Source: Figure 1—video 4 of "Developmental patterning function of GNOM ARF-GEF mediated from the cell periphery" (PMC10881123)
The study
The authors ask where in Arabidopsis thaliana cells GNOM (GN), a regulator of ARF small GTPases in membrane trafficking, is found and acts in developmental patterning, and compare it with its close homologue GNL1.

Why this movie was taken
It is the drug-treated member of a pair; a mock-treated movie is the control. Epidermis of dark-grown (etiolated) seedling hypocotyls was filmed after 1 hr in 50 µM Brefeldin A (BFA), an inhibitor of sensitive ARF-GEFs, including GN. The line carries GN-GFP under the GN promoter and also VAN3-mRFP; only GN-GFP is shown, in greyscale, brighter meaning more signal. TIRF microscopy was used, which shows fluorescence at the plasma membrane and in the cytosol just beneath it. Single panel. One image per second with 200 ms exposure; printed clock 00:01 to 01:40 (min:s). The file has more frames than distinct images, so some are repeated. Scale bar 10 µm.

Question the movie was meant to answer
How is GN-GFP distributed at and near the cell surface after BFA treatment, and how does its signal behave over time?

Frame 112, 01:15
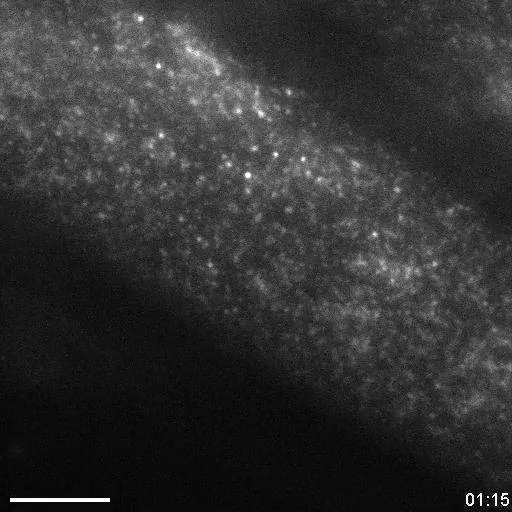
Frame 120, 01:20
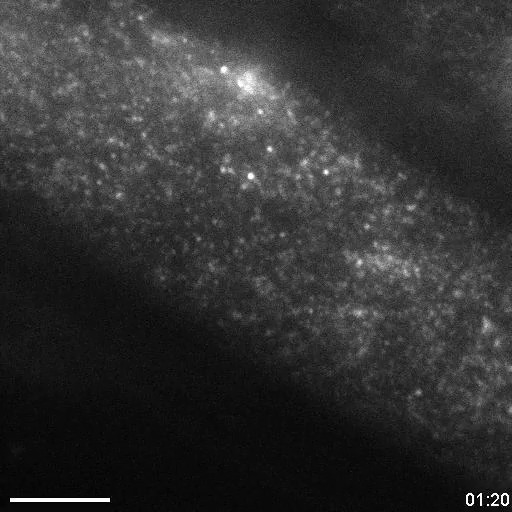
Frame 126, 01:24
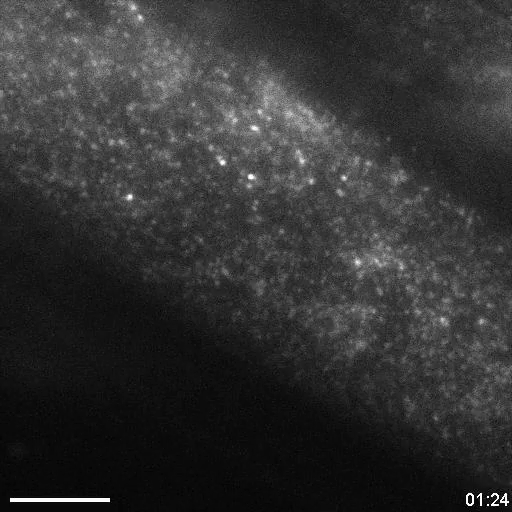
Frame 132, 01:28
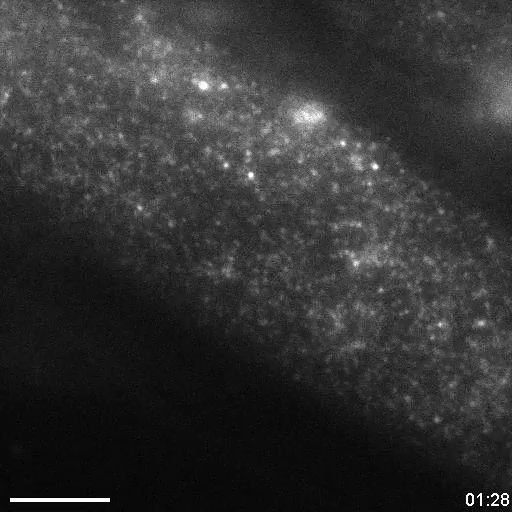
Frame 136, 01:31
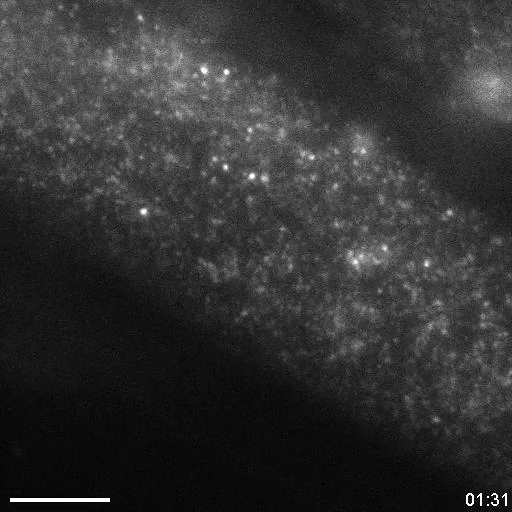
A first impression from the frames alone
A large, soft-edged fluorescent body about 5 µm across enters and glides slowly beside the main cell, and the notes never mention it. Seen in frames: a glow is hinted at near the border of the field by about 01:14 and is clear by 01:24-01:28. By 01:31-01:40 it is a rounded body several micrometres wide, far larger than any punctum. It shifts roughly 4-5 µm between about 01:28 and 01:40, near 0.3-0.4 µm/s, toward the main cell's brighter end. That is opposite to the runs along the main cell's upper flank and slower than them. The main cell's fixed puncta do not move with it, so it is not field drift. Inference: its blurred edge suggests it lies deeper than a strict evanescent field would reach, so illumination is probably partly oblique. It could be a nucleus with surrounding GN-rich cytoplasm, a large BFA-induced endomembrane aggregate, or an autofluorescent plastid. If GN-positive, it would be the only candidate here for a large BFA body, and nothing comparable is visible in the main cell.

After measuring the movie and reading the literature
Blurred glowing mass drifts past in neighbouring cell
One soft glowing patch about 5 µm wide really does drift in at the edge of the film, and it is most simply a moving clump of cell contents seen out of focus, since artificially blurring two sharper clumps in the main cell gives a similar patch, though what it is made of was not tested.

What could not be tested comes first: there is no z-stack, no second channel of this recording and no unlabelled control, so depth, GFP identity and content are inferences. The count is one body, in one neighbouring cell, in one movie.

The body is real. The spot where it comes to rest stayed near 50 grey levels for 80 s and then rose to 133; its excess light is about four times the largest of 300 earlier samples of the same flank. It measures about 5-6 by 4-5 µm, is unsaturated, and moves while the main cell's puncta shift by no more than half a pixel. It travels at nearly 0.9 µm/s for a few seconds, then almost stops.

The first reader's claim that the main cell holds nothing comparable fails. Two passages of bright, sharper masses run along its upper flank at about 77-82 and 86-91 s. I had argued that equal total light made these the same kind of object. That was too strong: the body's light rises and falls from 107,000 to 174,000 grey units, and agreement with the masses depends on the measuring radius. A direct test does better. Blurring two of three masses by 1.2-1.6 µm gives patches near the body's size, somewhat fainter; the third is too dim. Defocus of such a mass is therefore sufficient, not proven. The authors set the laser angle for each sample, and similar imaging records out-of-focus intracellular structures.

The drug's role is unsupported. Weaker moving soft patches occur in the one mock recording, and the one other BFA recording has no such body. Most tellingly, the paper's Figure 2C shows bright GN-GFP clusters several micrometres across in untreated dark-grown hypocotyls. Clustered Golgi or GN-rich cytoplasm is now likelier than a BFA body, although GN-GFP does sit in BFA-body cores in roots after this treatment, and the masses here are brighter relative to the cell than in mock. A nucleus is disfavoured, because GN-GFP nuclei are dark in roots while this body peaks at its centre. Autofluorescence remains possible.

Move-and-stall motion of this speed is ordinary for plant organelles (another species). The passages read on BFA-treated hypocotyls describe only puncta. The nearest known work is the source paper itself; what is left as new is one unremarked soft mass drifting past in a drug-treated hypocotyl. A z-stack with Golgi and trans-Golgi markers, plus unlabelled seedlings, would settle what it is.

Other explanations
Subsets of the best explanation. (a) Clustered Golgi or GN-rich cytoplasm, not BFA-specific (about 50%). For: Golgi-like clusters in untreated hypocotyl in Figure 2C and, smaller, Figure 8A; mock patches. Against: transients are brighter relative to cell level here (0.95) than in mock (0.38). (b) BFA body (about 25%, lowered after). For: GN-GFP in BFA-body cores after this dose and time in roots. Against: 0 of 1 other BFA recordings shows one, its largest transient being 0.18 of cell level; the BFA-body images viewed are all root meristem.
Nucleus (about 8%). For: size of some micrometres, slow. Against: GN-GFP nuclei are dark in root CLSM and this body peaks at its centre; blur could hide a dark centre.
Autofluorescent plastid or debris (about 10%). No control exists to exclude it. Against: 525/45 emission filter, dark-grown tissue.
Focus, display or scattered-light artefact (about 7%). Against: directed motion, no registration shift, unsaturated.

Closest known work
Nearest: PMC10881123 (source, opened): micrometre-scale GN-GFP clusters in untreated hypocotyl (Figure 2C), Golgi moving in TIRF kymographs of roots, GN-GFP in BFA-body cores in roots. Left as new: only that one soft mass is seen drifting in a BFA-treated hypocotyl.
PMC4591342 (opened, passages): organelles, vesicles and inert bodies stream at mean 0.6-1.5 µm/s or are nearly immobile, in N. benthamiana leaf without BFA; similar motion, different species and tissue.
PMC5853057 (opened, passages): CLC-GFP also labels brighter out-of-focus intracellular structures in variable-angle plant imaging; same optical effect, different marker.
PMC4635988 (opened, passages): cytochalasin D prevents fusion of BFA-induced PIN1-GFP aggregates in tobacco BY-2; related only to actin dependence.

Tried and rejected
Field drift, saturation and repeated frames as causes. "Equal integrated light proves one kind of object" was dropped: it varies with time and radius and was replaced by the blur test. The high-pass sharpness comparison is inflated by shot noise and the body's gradient. Video 6 (VAN3) is a different recording and cannot identify this body. Fits before t=90 are truncated by the field edge. The flank tracker can jump between masses, so only short runs were used. CLC2-GFP hypocotyls show bright moving bodies, but with another marker.

